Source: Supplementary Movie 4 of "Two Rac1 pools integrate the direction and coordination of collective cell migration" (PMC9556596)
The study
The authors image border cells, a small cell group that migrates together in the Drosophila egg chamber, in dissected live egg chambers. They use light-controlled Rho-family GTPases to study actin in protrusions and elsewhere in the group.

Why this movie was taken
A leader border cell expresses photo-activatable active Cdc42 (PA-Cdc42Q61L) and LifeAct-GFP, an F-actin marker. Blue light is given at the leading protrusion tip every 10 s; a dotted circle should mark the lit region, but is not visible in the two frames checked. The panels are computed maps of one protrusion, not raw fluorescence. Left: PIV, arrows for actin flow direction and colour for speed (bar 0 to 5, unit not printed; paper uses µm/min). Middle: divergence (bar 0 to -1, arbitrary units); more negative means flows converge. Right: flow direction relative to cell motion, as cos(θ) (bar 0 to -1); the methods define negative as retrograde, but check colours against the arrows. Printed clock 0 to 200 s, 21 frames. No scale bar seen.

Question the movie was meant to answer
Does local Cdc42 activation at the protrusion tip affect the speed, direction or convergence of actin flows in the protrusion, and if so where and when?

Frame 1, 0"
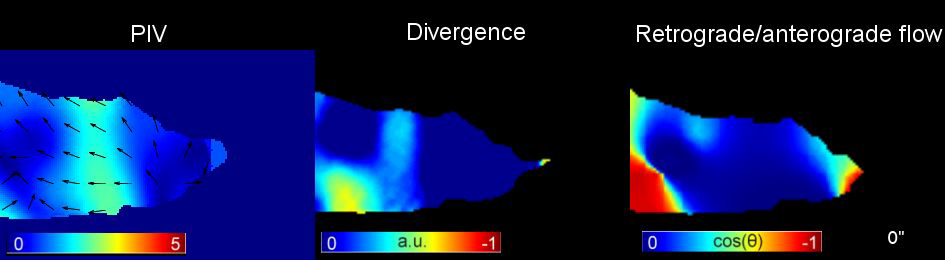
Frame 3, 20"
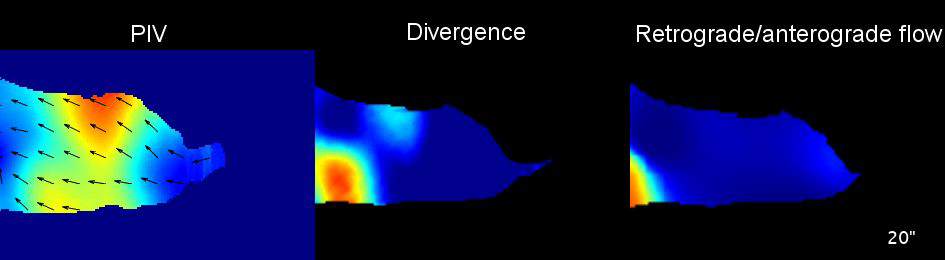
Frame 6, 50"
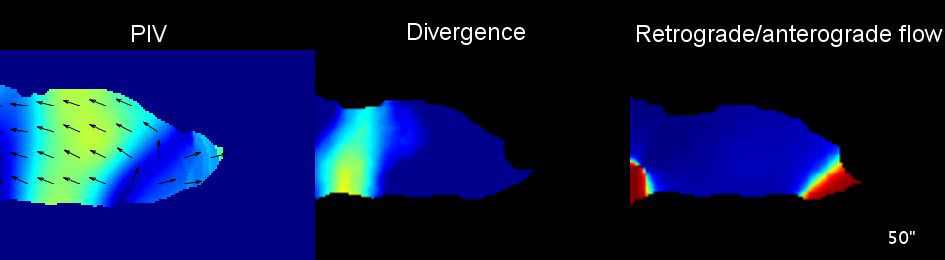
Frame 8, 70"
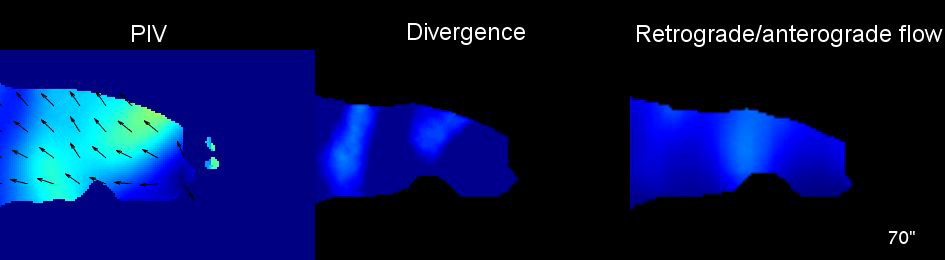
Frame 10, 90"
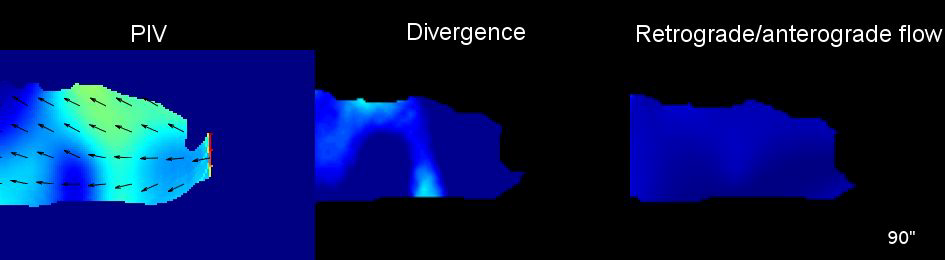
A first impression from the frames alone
The forward-flow zone at the base sweeps from one flank to the other and starts again after about 90-100 s. The notes treat forward flow at the base as three separate episodes that widen and retreat. In sequence, the direction map shows an ordered sweep. Forward flow appears at the surge-flank corner at 100 s, fills that half at 110 s and is central at 120 s. It lies in the opposite half at 130-140 s, shrinks into that corner at 150-160 s, and is absent at 170-180 s. It then re-enters on the surge flank at 190 s and spreads at 200 s. The first part of the movie fits the end of an earlier pass: forward flow sits in the opposite-flank corner at 0-60 s and is gone at 70-90 s. Entries are 90 s apart (100 and 190 s) and exits about 100 s apart (60 and 160 s). Inference: a contractile or assembly wave may circulate around the base cortex and be seen in one optical section, or a stagnation point may be carried across by a rotating flow component. Tip light comes every 10 s, so this rhythm would not simply follow the pulses. A rocking cell body, or sample drift whose direction rotates, could give the same sweep, and only about one and a half passes are recorded.

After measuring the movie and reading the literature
Forward actin flow switches sides at protrusion base
In the one lit border cell protrusion shown, a small patch of forward-moving actin at the base crosses once from one side to the other, but it lies at the cut edge of a heavily smoothed map, and random smoothed flow gives such a crossing in about a third of trials, so neither a circulating wave nor a 90-100 s rhythm is established.

The tests that would decide this (raw images with body motion removed, myosin, depth, many cells) cannot be run on these computed maps. The cause of the crossing is therefore untested.

A border-cell protrusion draws actin rearward from its tip. At the base this stream meets actin of the cell body and its cables, where it slows, converges and can reverse. The first reader saw the reversed patch travel between flanks and restart after 90-100 s, and proposed a wave or a rotating flow.

One crossing is real in the maps, in one protrusion. The patch is centred 12% of the way from the upper flank at 100 s, then 22, 36, 72 and 82%, and 90% at 150 s. Speed beside it agrees: the slow flank is lower, upper, then lower. Both panels share one vector field, so this is not independent proof.

The cycle is not established. At 0-50 s the patch stays in the lower corner. The 190-200 s event touches both flanks and then fills the base, unlike the 100 s entry. That is one crossing and two unlike entries.

The patch is also at the limit of the method. From 20 to 160 s it reaches at most 22 pixels from the cropped edge, about 1.2 um, while smoothing was sigma 1.2 um and 10 s. The panels are cropped differently: moving the direction map 36 pixels left raises agreement with arrows from 0.51 to 0.82, which puts the patch outside the arrow panel.

Random fields with this smoothing crossed in 28-46% of runs. Crossing with a same-flank restart was rarer, 5-13%, which counts somewhat against chance. Of three other protrusions, one, unlit wild type, also changes from upper to lower flank, with a full-width return about 90 s later in one column but not at the edge; two show no crossing. Two of four is near the random rate. It also suggests that Cdc42 light is not required for a flank change, from one wild-type protrusion.

Rocking of the protrusion is visible and contributes to the arrows (r = 0.74). It predicts the flank poorly: the sign is wrong at 70-90 and 140-160 s, and mid-protrusion and base have opposite flank differences at 80-110 s. A turning reference is unlikely because a fixed one fits well.

The paper describes convergence and separation of flows at this boundary, and Fig. 6a shows the corner patch. The best reading is irregular fluctuation of that known boundary, smoothed into a sweep. Two base cables pulling in turn is possible but undemonstrated.

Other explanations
1. Circulating contractile or assembly wave at the base, about 7%. For: one ordered crossing and later re-entry biased to the first flank; the joint pattern is uncommon in surrogates (5-13%); one crossing in unlit Movie 6 with a full-width return in one column. Against: one pass in this film; static zone at 0-50 s; 190-200 s touches both flanks; 2 of 3 other protrusions have no crossing. No myosin or depth data.
2. Rocking of the protrusion or body, about 12%. For: outline moves up, then down, and arrows tilt with it (r = 0.74); lagged correlation of flank speed difference with arrow tilt reaches 0.64. Against: zero-lag correlations only 0.35 (arrows) and 0.16 (outline); wrong sign at 70-90 and 140-160 s; at 80-110 s the flank difference at x 60-80 px is opposite to that at the base (+0.90 to +1.56 against -0.70 to -1.23), while rigid rotation should give one sign along the protrusion (sign argument is inference).
3. Turning reference ('instantaneous direction of cell motion'), about 6%. For: the map is defined relative to it. Against: one fixed rightward reference gives r = 0.82, worse when rotated by 20 or 40 degrees, all frames pooled; PIV speed changes flank too.
4. Edge extrapolation or mask artefact, about 5%. For: zone no wider than about one smoothing sigma and outside the PIV panel. Against: neighbouring PIV columns slow on the matching flank; where the zone is wide (0, 190-200 s) arrows do point forward.

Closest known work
PMC9556596 (source, opened) is nearest: the same zone, described as convergence and separation of protrusion and cable flows. Left as new: only the order in which the two flanks reverse, seen as one crossing in this protrusion.
PMC11802916 (opened, passages): Drosophila macrophages, same PIV code with Gaussian smoothing in space and time; retrograde flow is compressed beside the cell body. Same kind of base convergence; no lateral sweep in the passages read.
PMC6718686 (opened; no match for wave, pulse, oscillat, period): border-cell protrusions and contractility.
PMC4753493 (abstract opening only): modelled actomyosin layer with travelling waves and vortices; precedent in theory only.
PMC5399299 and PMC4759631 (abstract openings only): myosin oscillation in follicle cells; different cells, no sweep described there.

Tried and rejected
Four-parameter outline registration printed nothing (likely timeout); replaced by a coarse grid and arrow-to-map correlation. The first grid stopped at its search border and was not used. Time lags of one frame between panels fit worse than none. Rocking was tested at nine lags: the best, 0.64 at lag -2 with arrows, is unconvincing in 21 smoothed frames, and outline motion gave 0.27 there. Automatic arrow reading failed at mask edges and those hits were discarded by eye. My first draft said no other movie repeats any ordered crossing; Movie 6 contradicts that in part and the count was corrected. Searches for lateral or circulating waves at a protrusion base found no match.

